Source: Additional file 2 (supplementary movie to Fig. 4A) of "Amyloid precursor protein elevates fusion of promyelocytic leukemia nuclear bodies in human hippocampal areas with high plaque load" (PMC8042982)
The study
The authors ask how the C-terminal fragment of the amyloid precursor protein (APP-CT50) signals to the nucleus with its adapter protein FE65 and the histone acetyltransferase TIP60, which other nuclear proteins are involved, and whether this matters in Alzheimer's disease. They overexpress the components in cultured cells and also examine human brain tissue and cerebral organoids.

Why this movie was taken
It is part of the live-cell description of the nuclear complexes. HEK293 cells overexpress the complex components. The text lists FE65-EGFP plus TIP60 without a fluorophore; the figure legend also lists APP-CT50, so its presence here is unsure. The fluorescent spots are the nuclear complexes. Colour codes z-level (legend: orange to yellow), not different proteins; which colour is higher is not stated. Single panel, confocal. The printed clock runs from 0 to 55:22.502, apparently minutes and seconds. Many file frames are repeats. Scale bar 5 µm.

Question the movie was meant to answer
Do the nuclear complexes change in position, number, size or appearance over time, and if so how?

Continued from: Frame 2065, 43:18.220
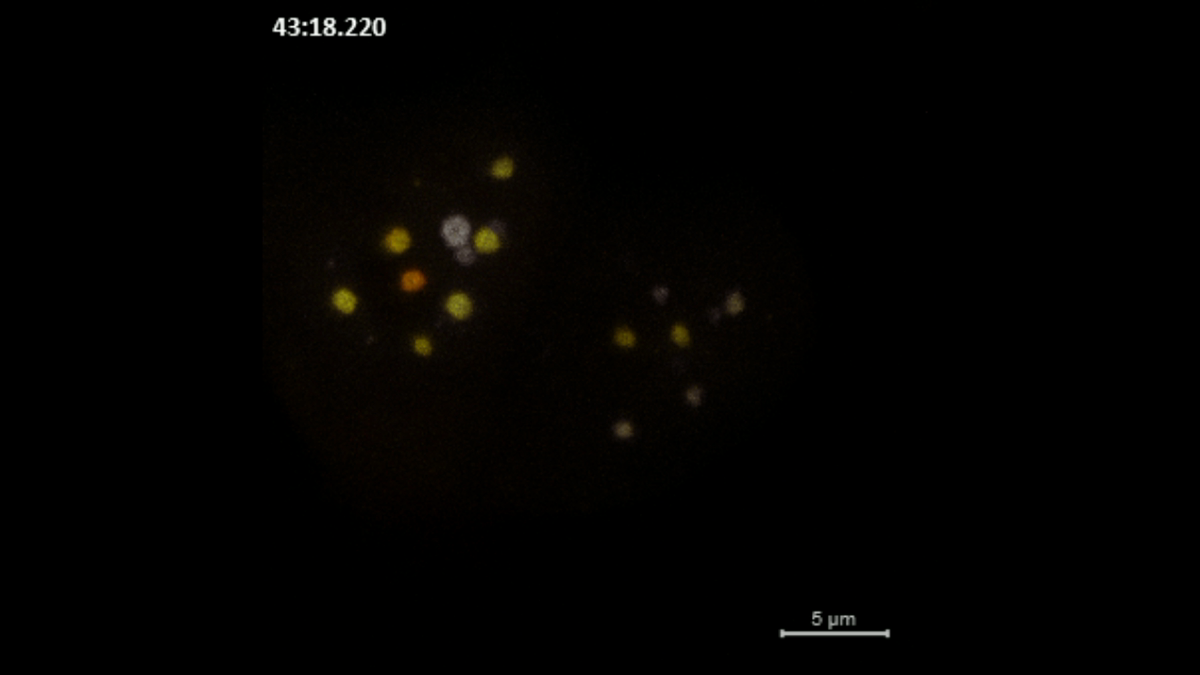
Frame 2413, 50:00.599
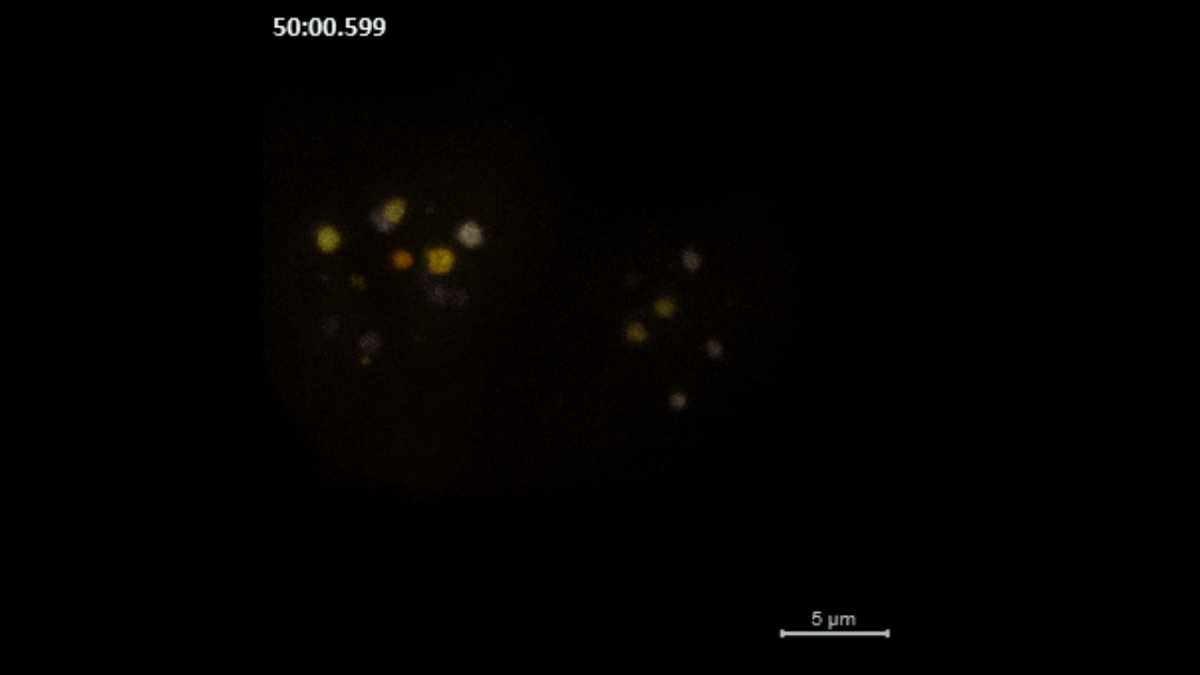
The larger group's nucleus bursts into a new roll between about 45:36 and 46:45, after some two minutes of gentler motion. By best matching, FE65 complexes nearest one depth extreme travel about 2.4 µm upward and several others 1 to 2 µm, while upper complexes shift toward the opposite depth extreme. The largest complex dims there into a faint blur and the uppermost one disappears. Only six obvious complexes remain at 46:45, but by 48:51 about 11 are visible, with several faint ones emerging at that extreme. This rebound supports rotation out of and back into the imaged volume over dissolution, although individual identities are uncertain.

The smaller group turns more smoothly in plane: lower and outer complexes swing about 2.4 to 2.9 µm, while one near the facing flank moves only about 0.5 µm. A faint complex brightens and slides onto another at a different depth, then fades after 46:45, its partner intact.

In the larger group, a complex overlapping one from another depth at 47:42 clears it by 48:51, so they had not fused. Tiny FE65 bodies persist and seem to move with the nucleus, making noise unlikely, but show no clear growth.

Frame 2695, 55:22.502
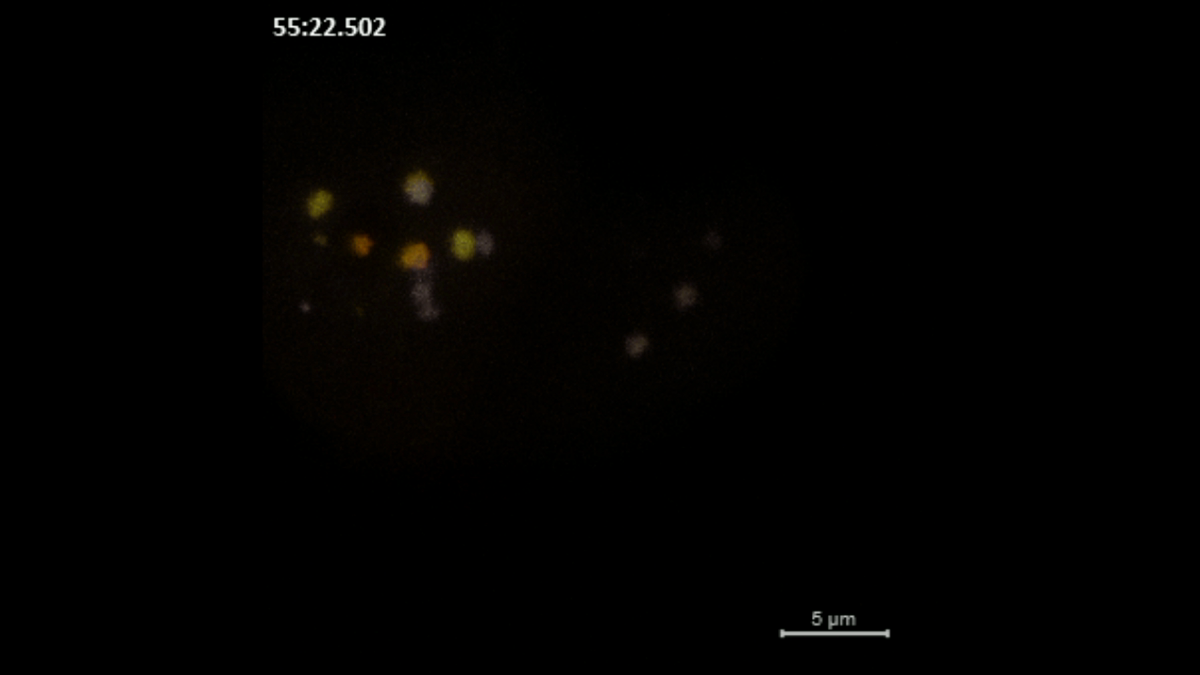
The larger group's nucleus now turns in the reverse of its earlier in-plane rotation, by roughly 30°. Its outer-flank FE65 complexes rise 1.7 to 2.7 µm, upper ones shift 1.5 to 2 µm toward the smaller group, and a tiny lower one sweeps about 3.7 µm. The nucleus also tilts: two lower outer complexes brighten, then fade at one depth extreme, while the facing-flank complex moves away from it. Another emerges beside that complex at the first extreme, probably by entering the imaged volume.

The smaller group falls from six visible complexes to three as its remaining bodies shift toward that extreme. One nearly vanishes and returns, favouring movement out of range over dissolution. The diffuse FE65 haze where this nucleus lay has fallen by more than half since about 34:30, more than in the larger nucleus, as expected if the nucleus itself is leaving the volume. The lower margin of the larger group's cell has drawn in by about 6 µm since 20:00, so this cell is retracting or rounding, or the focus is drifting from its base.

Two complexes in the larger group touch at different depths, then part to about 2.1 to 2.3 µm; an upper pair ends almost stacked but distinguishable. Across the movie, nuclear motion explains most apparent change in position and number. One early fusion remains likely and the FE65-rich rims have filled in, so the complexes appear stable but able to merge occasionally and to change internally; dissolution of the vanished ones cannot be excluded.

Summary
FE65-EGFP, co-expressed with TIP60, forms long-lived nuclear complexes that are carried about more than they are remodelled. At 0:00, 26 round bodies about 0.4 to 1.7 µm across are already assembled, in two groups that lie in the brighter, nucleus-like ovals of two neighbouring cells. The larger ones have an FE65-rich rim.

Two bodies in the larger group overlap by 2:18. They round into one sphere, about 1.3 µm across by 4:24, which still appears single at 8:49; this is the only likely fusion. From about 5 minutes, complexes at opposite depths often move in opposite directions, so both nuclei appear to roll. The larger group also turns in plane, roughly half a turn in one sense by about 46 minutes, then partly back. The smaller group rolls mainly one way, most strongly between 17:37 and 19:21, and rolls back between about 33:31 and 36:13. Motion comes in bursts. Most crossings end with partners intact, and 27 complexes are visible through most of the time to 26:38.

From 28:56 many fade near one depth extreme, and only three remain visible in the smaller group at 55:22. Exit from the imaged volume is likeliest, as the smaller nucleus's own haze fades too. Cell retraction or rounding, focus drift, bleaching or dissolution may contribute.

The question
The movie answers partly. Position changes clearly: complexes travel micrometres, largely with nuclear rolling and turning (5:22, 20:30, 30:16, 36:47), while the cell outlines do not turn. True number changes little for the first 27 minutes. The larger group goes from 13 to 12 through one likely fusion (0:00 to 4:24), while apparent gains and losses in the smaller group mostly fit hiding or depth movement. Size shows no growth apart from the merged body; the largest narrows from about 1.7 to 1.45 µm by about 26 minutes. Appearance changes: in large, isolated bodies the rim falls from about 1.3 times the core to equal brightness by about 30 minutes, at all depths and with edges still sharp. Brightness also falls, by about 40% in middle-depth complexes of the larger group, probably by bleaching. Late number and size remain unresolved because complexes leave range and identities become uncertain.

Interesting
1. The nuclei appear to rotate in bursts, often independently, and can reverse. Intermittent cytoskeletal pulling could drive this. I am fairly sure of rotation, but the driver is a guess. Test it with nuclear-envelope and chromatin markers, then microtubule depolymerization, dynein inhibition or disruption of nucleus–cytoskeleton linkers.

2. FE65 is enriched at the rim of large complexes at first, then the core fills in. Early on the core brightens while the rim does not, which bleaching alone would not do. FE65 may penetrate a core first occupied by another component, perhaps TIP60, or the shell may be remodelled. The change is clear; its cause is open, and light exposure could contribute. Test it with two-colour super-resolution imaging of FE65 and TIP60, untagged FE65, and lower light doses.

3. Fusion is rare despite frequent close approach. The merged sphere matches the combined volume of its two precursors (about 0.87 and 1.07 µm across, predicting 1.24 µm), supporting liquid-like fusion. Chromatin tethering or a stiff shell might keep others apart, although many contacts were only overlaps in depth. I am fairly sure of the fusion and unsure of any barrier. Test with fast isotropic 3D imaging, photobleaching recovery and chromatin co-tracking.

